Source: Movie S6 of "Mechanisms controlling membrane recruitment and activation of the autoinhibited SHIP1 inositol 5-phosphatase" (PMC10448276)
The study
The authors use single-molecule TIRF microscopy, on supported lipid bilayers and in living cells, to ask what recruits SHIP1 to membranes and controls its activity. Known lipid-binding domains serve as comparison proteins.

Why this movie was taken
By file order and supplement text, it shows mEos3.2-LactC2, a phosphatidylserine sensor, in live differentiated PLB-985 neutrophil-like human cells on fibronectin-coated glass, as a comparison for SHIP1. mEos3.2 converts from green to red fluorescence with 405 nm light; only a fraction is converted so that single molecules can be resolved. TIRF illuminates only a thin layer next to the glass. One greyscale panel; imaging at 23 °C. Stated interval 52 ms, playback 20 frames per second; the printed clock runs from 0.00 to 19.90 s, which fits 50 ms steps better. That interval is stated for some bilayer movies, so the identification is not fully certain. Scale bar 2 µm.

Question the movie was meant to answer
How do individual molecules of this lipid sensor behave at the plasma membrane, and how long does each stay visible there?

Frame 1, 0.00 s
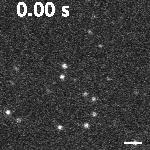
The system is the inner face of a neutrophil-like cell's plasma membrane where it adheres to fibronectin, sampled by the phosphatidylserine sensor mEos3.2-LactC2. In cells generally, phosphatidylserine is concentrated in the cytosolic leaflet. LactC2, the lactadherin C2 domain, binds its headgroup without needing calcium, with hydrophobic loops dipping into the bilayer. The sensor should therefore cycle: it arrives from the cytosol, drifts laterally with the lipid it holds, then lets go. Cytosolic molecules diffuse too fast to form a spot in one exposure, so a compact spot implies a molecule slowed by the membrane. The experiment tests how far each molecule wanders and how long it stays, a baseline for judging SHIP1's membrane contacts. A spot can vanish by unbinding, but also by mEos3.2 bleaching or blinking, so visible time is a lower limit on binding.

At the start, roughly a dozen clear molecules are already on the membrane, well separated across about 17 µm, with several fainter candidates. They are sparse because few probes have been converted; later work with this system used a single 50-100 ms exposure to 405 nm light (PMC12657763). The sensor and its lipid are probably far more abundant. The dimmer, smeared ones may be moving during the exposure, or sitting slightly farther from the glass. No cell edge shows, and one frame cannot reveal mobility.

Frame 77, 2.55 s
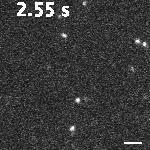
The membrane-bound LactC2 molecules are turning over and moving: by 2.55 s the starting arrangement has been replaced. A few can plausibly be followed for more than a second, one of them left of centre from the start to 2.55 s, shifting up to roughly a micron in 0.4 s. That suggests a diffusion coefficient of about 0.3-0.5 µm²/s, typical of a peripheral protein carried by lipid in a fluid bilayer rather than anchored to cytoskeleton, although links between crossing molecules are uncertain.

One molecule near the centre behaves differently: it stays within about 0.1 µm from 0.05 to 0.35 s, and signal reappears briefly at the same place at 2.35-2.40 s. A trapped or stuck, blinking probe, or two captures at one site, could explain this.

Clear molecules fluctuate rather than decline steadily: about fifteen at 0.45 s, seven at 0.70 s, twelve at 2.25 s and six at 2.55 s. Bleaching, dark states and unbinding remove them, while new arrivals replace them. This does not show phosphatidylserine loss. Bright molecules now occupy areas that began empty, including two side by side at the right. Their closeness is probably a chance encounter.

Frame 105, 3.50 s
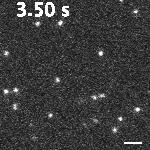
The membrane is refilling with visible sensor: clear molecules dip to about four at 2.70 s, then climb unevenly to about sixteen by 3.50 s. Recovery from dark states, fresh binding of already converted probe, drift from neighbouring membrane and any new mEos3.2 conversion could all contribute. A real rise in phosphatidylserine is unlikely within a second and cannot be inferred from so few labelled molecules.

Two LactC2 molecules in the upper left can be followed for at least about 0.6-0.8 s, so they outlast many exposures. Both wander irregularly, in steps of about 0.2-0.9 µm between sampled times, giving roughly 0.3-0.4 µm²/s. They change direction repeatedly, as expected for lipid-tethered diffusion rather than directed transport. By contrast, a dim spot at the lower left stays within about 0.1 µm from 2.60 to 3.50 s, so it is trapped, stuck nonspecifically, or autofluorescent. Newcomers appear across the field with no shared destination, and the close pairs now present probably reflect crowding by chance, not clustering.

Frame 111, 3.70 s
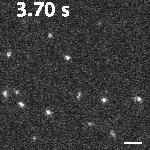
Individual LactC2 sensors keep drifting slowly with the membrane while others drop out, so turnover continues: about eight of the molecules present at 3.50 s can be followed to 3.70 s. They end 0.3-0.75 µm from where they began, giving roughly 0.3 µm²/s, close to the earlier estimate but biased toward slow, easily linked molecules. The close pair at centre right separates from about 0.9 to 1.5 µm by 3.60 s, supporting a chance encounter.

Most losses are in the upper half, where the starting molecules vanish except one at the left. Some go within one or two exposures, as expected from either mEos3.2 bleaching or dark states, or LactC2 release. One at lower right dims over three exposures instead, perhaps by moving faster or away from the glass. Newcomers partly replace them, including one near the top that hardly moves for 0.15 s, and clear molecules settle near thirteen. Such small numbers do not show a regional change in phosphatidylserine.

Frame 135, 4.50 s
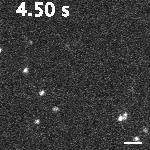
The visible pool of LactC2 sensor holds and then falls while bound molecules keep diffusing: clear molecules stand near thirteen at 3.95 s, fall to about six at 4.35 s, and recover to about nine. Such reversals fit chance turnover of a sparse converted pool better than steady bleaching.

Left of centre, turnover can look like fast travel. One sensor fades over 3.85-3.90 s just as another appears about 1.2 µm away at 3.95 s, a distance the usual few tenths of µm²/s would rarely cover in one exposure, so these are probably two molecules. The newcomer then wanders less than about a micron by 4.50 s. No molecule in the field can be followed through the whole 0.8 s, so visible stays are mostly shorter than that.

Three neighbours in the upper half disappear between 4.20 and 4.35 s. Independent bleaching or release could explain this, as could slight local lifting of the membrane from the glass. At the far lower right, a molecule stays within about 0.2 µm from 4.10 to 4.50 s, so trapped or stuck probes persist among mobile ones. Also at lower right, two molecules stand about 0.5 µm apart at 4.50 s, which does not demonstrate binding between them.

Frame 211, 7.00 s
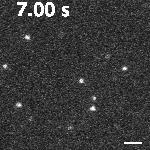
The membrane patch exchanges visible LactC2 sensor rapidly and at one point nearly empties. Clear molecules number about twelve at 4.60 s and mostly six to ten until 5.90 s, drop to only two at 6.10 s, then rebound to about eleven by 6.65 s and seven by 7.00 s. The two survivors at 6.10 s stay bright, so separate bleaching, dark states or release fit better than the membrane leaving the glass. Dark-state recovery, binding, lateral entry or conversion then offset the losses.

One molecule at the upper left can be followed from 4.75 to 6.40 s, drifting 2.5 µm with frequent reversals, roughly 0.3-0.4 µm²/s and a visible stay of at least 1.6 s. A second molecule appears near it at 6.20 s and is the one still there at 7.00 s; both are visible together at 6.30 s, so they are not one long-lived sensor.

At lower right, one member of the close pair is lost after 4.70 s. The other lingers until 5.45 s, while a newcomer arrives at 4.85 s and is last clear near 5.60 s. These molecules met by chance and were lost independently.

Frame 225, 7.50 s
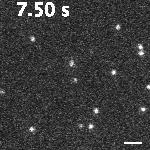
The inner membrane leaflet holds LactC2 sensors in different states of mobility. Most wander, but one near the centre stays within about 0.1 µm from 7.20 to 7.50 s, when a lipid-carried molecule at 0.3-0.7 µm²/s should stray roughly 0.6-0.9 µm. It may be trapped by a membrane-associated structure or stuck nonspecifically. It appears at 7.15 s beside a mobile molecule that has been there since 6.60 s, and both are visible for two exposures, so this is a newcomer rather than a capture of that molecule. It sits within about 0.03 µm of the place where signal held still at 0.05-0.35 s and returned at 2.35-2.40 s, so the site itself is fixed.

The upper-left molecule shifts up to about 0.5 µm between samples; it has been visible since 6.20 s, about 1.3 s. Near the bottom, two newcomers come within about 0.5 µm, then stand about 1.1 µm apart at 7.50 s, which argues against stable binding.

Clear molecules stay near seven to nine until 7.30 s, then reach about thirteen, largely on the right. Dark-state recovery, binding, lateral entry or conversion could supply them.

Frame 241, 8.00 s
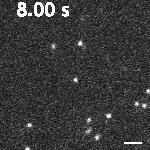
The inner leaflet is now displaying clearly different mobilities. The immobile molecule near the centre, visible in every exposure since 7.15 s, stays within about 0.1 µm through 8.00 s. A lipid carried at 0.3-0.7 µm²/s should stray 1 µm or more in that time, so trapping or nonspecific sticking now looks more likely than a chance pause. Its brightness fluctuates without movement.

Above it, two newcomers contrast with each other: one, from 7.55 s, stays within about 0.3 µm, while the other, from 7.60 s, drifts nearly 1 µm in 0.4 s. Farther left, the molecule followed since 6.20 s dims at 7.90 s and is gone by 8.00 s, after about 1.7 s. Bleaching or release could end it.

Clear molecules drop from about fifteen to eight by 7.85 s as the upper right empties and those at lower middle fade, then return to about twelve. At lower right, one of a close pair is missing at 7.90 s, but a pair is present at 8.00 s, the returning molecule within about 0.2-0.3 µm of where it was lost, suggesting mEos3.2 blinking.

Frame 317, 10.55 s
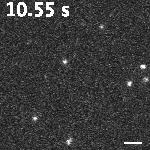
The stationary molecule near the centre was held for a limited time. It remains within about 0.1 µm through 9.00 s and is absent from 9.05 s, so it stayed put and visible in every exposure for about 1.9 s. Bleaching, detachment or escape could end this. A new spot appears 1.3 µm away at 9.10 s, farther than a lipid-carried molecule usually moves in 0.1 s, so it is probably a separate arrival.

At centre right, a LactC2 molecule can be followed from about 8.05 s through 10.55 s, one of the longest visible stays. It lingers near one place until about 10.0 s, then moves some 1.5 µm away while another sensor appears close to its old position at 10.30 s. Its diffusion coefficient is about 0.5 µm²/s, so it is an ordinary mobile molecule. Near the lower right, another likely track covers 0.8-0.9 µm per interval.

The close pair at the right is still present at 8.45 s but both are gone by 8.85 s, lost separately. Clear molecules hold near eight to eleven until about 9.6 s, dip to about four at 9.95 s, recover to about ten at 10.30 s and end near eight, within earlier fluctuations.

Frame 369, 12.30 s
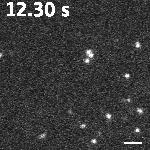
The membrane regains visible LactC2 sensor: clear molecules fall to about five by 10.85 s, then climb unevenly, to about thirteen at 11.65 s, down to six at 11.75 s and back to about twelve by 12.30 s, mostly on the right. That side had nearly emptied by 10.85 s, so its refilling argues against lasting depletion there. Dark-state recovery, binding, lateral entry or conversion could supply the newcomers.

Two likely tracks on the right last from 11.40 to 12.30 s. One shifts about 0.4-0.7 µm per 0.3 s, roughly 0.3 µm²/s; the other shifts about 0.2-0.7 µm, nearer 0.2, consistent with a lipid-carried probe. By contrast, a dim spot at lower middle appears at 11.50 s and holds within about 0.1 µm in every exposure through 12.30 s, which means trapping, nonspecific sticking or autofluorescence.

Three molecules lie within about 1 µm near the upper centre at 12.30 s, where only one was visible at 12.00 s. Such a trio is uncommon at this density, but could occur by chance among many frames. It could mark a locally favoured site only if it persists or recurs.

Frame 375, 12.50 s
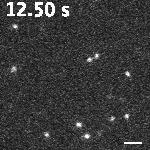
The trio near the upper centre breaks up, which argues against a favoured site. Three probable LactC2 molecules are still plausible at 12.35 s, but only two remain from 12.40 s. These shift to about 1.3 µm apart and then back to 0.9 µm, as independently diffusing sensors can. The third probably bleached, entered a dark state or unbound.

About seven molecules can plausibly be followed for the full 0.2 s, with net shifts of 0.2-0.95 µm. This implies roughly 0.4 µm²/s, again consistent with lipid-carried diffusion. At centre right, a sensor is smeared and dim at 12.45 s but compact again at 12.50 s, so brief fast movement or fluctuating emission can mimic loss. By contrast, the upper-right molecule dims at 12.45 s and is absent at 12.50 s.

Clear molecules fall from about thirteen to ten as several disappear on the right, while two newcomers persist on the left. Such exchange does not indicate phosphatidylserine redistribution.

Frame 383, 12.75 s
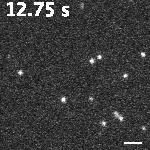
The membrane replaces sensors, probably LactC2, about as fast as it loses them: three bright molecules, at upper left and lower middle, vanish by 12.60 s, and one at lower left dims and goes by 12.65 s. Clear molecules dip to about seven, then recover to about ten as newcomers appear left of centre and on the right. The first brightens over three exposures while shifting only about 0.2 µm, as a molecule settling on the membrane or recovering emission might.

At lower right, two molecules come within about 0.5 µm, share one broad, bright spot at 12.65-12.70 s, then probably separate to about 0.8 µm. This fits a brief chance crossing rather than stable binding.

The upper-centre pair stays 0.8-0.95 µm apart and shifts only 0.3 µm in the same direction. That weakens my earlier reading of fully independent motion there: locally slow membrane or shared confinement is possible, though 0.25 s of similar motion could be chance.

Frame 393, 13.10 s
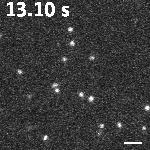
The membrane gains visible sensor, probably LactC2, while one molecule shows how blinking can mimic release. At the far lower right, a molecule stays within about 0.1 µm, dims at 12.85 s, is absent at 13.00 s and reappears at the same place by 13.10 s. A trapped or stuck probe with an mEos3.2 dark state fits best, though a second molecule caught at one site is possible.

Clear molecules rise from about ten to fourteen. Two near the centre brighten together from 12.90 s, so slower motion, emission recovery or local membrane approach to the glass are all possible. Newcomers at upper centre and lower left offset two losses at upper right.

The upper-centre pair loses one member by 12.90 s, so shared confinement remains untested. At lower right, the pair lingers about 0.5–0.8 µm apart through 13.00 s before only one remains, so my "brief crossing" was premature; chance remains plausible, without evidence of binding.

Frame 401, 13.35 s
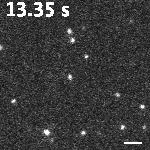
The sensors, probably LactC2, now show that neighbours can be lost independently. The two central molecules that brightened together at 12.90 s disappear separately, one by 13.25 s and the other by 13.35 s. Local membrane lifting would tend to dim both at once, so separate mEos3.2 bleaching, dark states or release fits better.

At upper centre, two molecules approach from about 1.5 to 0.7 µm, then stay about 1 µm apart, while two others just below them vanish by 13.35 s. The earlier crowding there has recurred, slightly reopening the idea of a favoured site, but this looser, shrinking group still fits chance.

At the far lower right, a spot again fades almost completely and returns dimly at the same place, strengthening the case for a trapped or stuck, blinking probe. A newcomer above the centre brightens from 13.25 to 13.30 s, then barely moves, as a molecule landing or slowing might. Clear molecules fall from about fourteen to ten or eleven, within the usual fluctuations.

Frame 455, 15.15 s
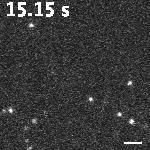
The membrane now shows stationary sites alongside fast turnover. The far lower-right spot is still in place at 13.65 s, absent at 13.95 s and present again from 14.10 s, with faint signal at 15.15 s. That recurrence strengthens the case for a stuck, blinking probe, though repeated binding at one site could look similar. At lower middle, the dim molecule present since 11.50 s stays within about 0.1 µm, flickering, until it is lost after 14.30 s, about 2.8 s in all.

Right of centre, the central molecule missing at 13.35 s is back by 13.40-13.45 s within about 0.4 µm, so its loss was probably a dark state. Signal then stays within roughly 0.5 µm there until 13.90 s, again from 14.05 to 14.75 s and from 15.05 s, moving at about 0.1-0.2 µm²/s. This may be a confined, blinking probe or repeated arrivals at a slow patch of membrane.

The upper-centre group has vanished by 13.65 s, weakening the favoured-site idea there. One likely track nearby shifts about 0.75 µm between 13.95 and 14.25 s, so mobile LactC2 sensors persist.

Clear molecules fall from about twelve to four at 13.95 s and two at 14.90 s, then recover to about eight, so the visible pool is not exhausted.

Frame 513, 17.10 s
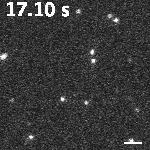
The membrane patch recovers from another low in visible LactC2 sensor, while a new immobile site appears. Clear molecules fall from about nine at 15.50 s to three at 15.80 s, then climb to about fifteen at 16.80 s and ten at 17.10 s. The survivors at the low stay bright, so independent losses fit better than the whole membrane leaving the glass.

At upper right, a molecule appears at 16.40 s and is visible in every exposure within about 0.1 µm through 17.10 s, when a lipid-carried probe should stray about 1 µm. Trapping or nonspecific sticking is likely. A likely track left of centre shifts 0.4-0.8 µm per interval, about 0.3 µm²/s, so mobile binding continues.

Just right of centre, signal is missing from 15.25 s, then returns within 0.3-0.65 µm of its earlier position at 16.25-16.60 s and again near 17.10 s, leaving blinking within confinement and chance replacement both open. At the left edge, two molecules 1 µm apart probably overlap by 17.10 s.

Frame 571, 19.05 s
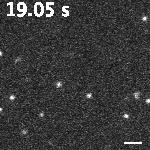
The membrane runs briefly empty of clear LactC2 sensor, then refills. Clear molecules rise to about thirteen near 17.20 s, fall to five at 18.05 s and two or three from 18.15 s, and none is clear at 18.40-18.45 s, though a dim, smeared spot remains at the right. About three appear by 18.65 s and eleven by 19.05 s. The emptying is a run of separate losses: molecules stay bright until they go, and the last three are lost one after another between 18.30 and 18.40 s. That argues against a focus change or the membrane leaving the glass. New arrivals also slow, to about three between 18.0 and 18.5 s against eleven or twelve per half second on average, so a thin supply lets ordinary losses empty the field. Chance, or a converted pool that is becoming depleted, could cause this; phosphatidylserine itself need not change.

Before the gap, the stationary upper-right probe stays within about 0.1 µm through 18.30 s, held about 1.9 s since 16.40 s. A likely upper-centre track shifts only 0.25-0.4 µm per sampled interval, though its exposure-to-exposure steps are ordinary, about 0.3 µm²/s, as for a mobile probe that happens to stay local. Three molecules within 1 µm at lower left at 17.45 s are gone by 17.75 s, so that crowding was transient.

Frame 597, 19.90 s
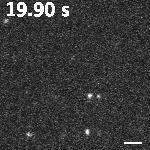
The membrane loses its visible LactC2 sensor one molecule after another: clear molecules fall from about eleven at 19.05 s to five or six at 19.35 s and one at 19.65-19.70 s, before newcomers bring about four or five. Survivors stay bright, so this decline looks like separate bleaching, dark-state entry or release, not a focus change. Arrivals through the movie come at scattered times without bursts, so repeated conversion pulses need not be invoked.

Two molecules, at upper right and far left, can be followed for 0.5-0.6 s, shifting 0.7-0.85 µm, again about 0.3 µm²/s. By contrast, a newcomer right of centre stays within about 0.15-0.2 µm from 19.25 to 19.85 s, the only clear sensor left at 19.70 s, then is gone. Below it, signal is lost after 19.20 s, shows faintly at 19.35-19.40 s and returns from 19.85 s within about 0.15 µm of its starting place. This is the same area right of centre that held slow signal near 13-15 s, which favours a trapped, blinking probe or a recurring slow site over a single chance replacement.

Overall, mostly mobile molecules remain visible for tenths of a second to a few seconds, but mEos3.2 photophysics prevents reading those times directly as binding lifetimes.

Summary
The sensor, mEos3.2-LactC2, reports phosphatidylserine on the inner leaflet of the adherent plasma membrane. It is known to bind the lipid headgroup without calcium, so it should arrive from the cytosol, drift with the lipid, and let go. In the movie, sparse converted molecules appear, wander and vanish throughout. At 0.00 s about a dozen are clear; numbers then fluctuate between none and about eighteen, with highs near 3.55, 7.60 and 13.25 s and lows near 2.70, 6.10, 9.95, 14.90, 18.40 and 19.70 s. The average is about nine until 13 s and about six afterwards, so the visible pool may be slowly depleting. Arrivals come at scattered times, as independent events would. Most trackable molecules move irregularly at roughly 0.3-0.4 µm²/s on average, as expected for a lipid-carried protein rather than directed transport. A minority stay put, notably near the centre from 7.15 to 9.00 s and at upper right from 16.40 to 18.30 s. Close neighbours, such as the trio at 12.30 s, soon disperse. None of this requires a change in phosphatidylserine.

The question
The movie answers it partly. Linked exposure by exposure, molecules stay visible for a median of about 0.3 s and a mean of 0.4 s; about one in ten lasts 0.9 s or more, and the longest likely track runs about 2.7 s, from 8.05 s. Binding lifetime remains unresolved, because release, bleaching and dark states all look like disappearance, as the far lower-right spot shows by vanishing at 13.00 s and returning at 13.10 s; mEos3.2 is known to blink several times before bleaching (PMC7536177). Two companion movies point the same way. Dye-labelled LactC2 on a phosphatidylserine bilayer diffuses similarly, about 0.3-0.4 µm²/s, but stays visible far longer, averaging about 2.6 s. The mEos3.2-Grp1 sensor in cells shows nearly the same visible times as LactC2. Fluorophore lifetime therefore probably limits the stays seen here, although the membranes differ too. In later work with this system, mEos-LactC2 stayed about 3.5 times longer than SHIP1 constructs in these cells (PMC12657763), so the sensor can still show that SHIP1's shorter stays are not set by bleaching alone.

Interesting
1. Some sites hold signal in place. The central site lit up at 0.05-0.35, 2.35-2.40 and 7.15-9.00 s at positions agreeing within about 0.03 µm, and a dim lower-middle spot held from 11.50 to 14.30 s, with faint signal there again near 19.9 s. They could mark trapping at a membrane structure, a stuck blinking probe or autofluorescence. Immobility is clear; its cause is not. Test: image a lipid-binding-dead LactC2 mutant and untransfected cells, then co-image clathrin or actin.

2. A patch about 1 µm wide right of centre holds signal in about 88 of 400 exposures, the most in the field against an average near 15, and molecules there move at only about 0.1-0.2 µm²/s from 12.75 to 14.75 s. Cytoskeletal corrals or locally retained lipid could cause this, but blinking of one confined probe inflates such counts, and the site was picked after the fact. Confidence is low. Test: map diffusion over many tracks, with and without latrunculin.

3. No clear molecule remains at 18.40-18.45 s. The losses before it are separate and survivors stay bright, so a focus drift or membrane lifting is unlikely; arrivals slow just then. Chance could produce one such gap, and late depletion of converted probe makes it likelier. Test: log the 405 nm light and see whether gaps become commoner as each recording ages.

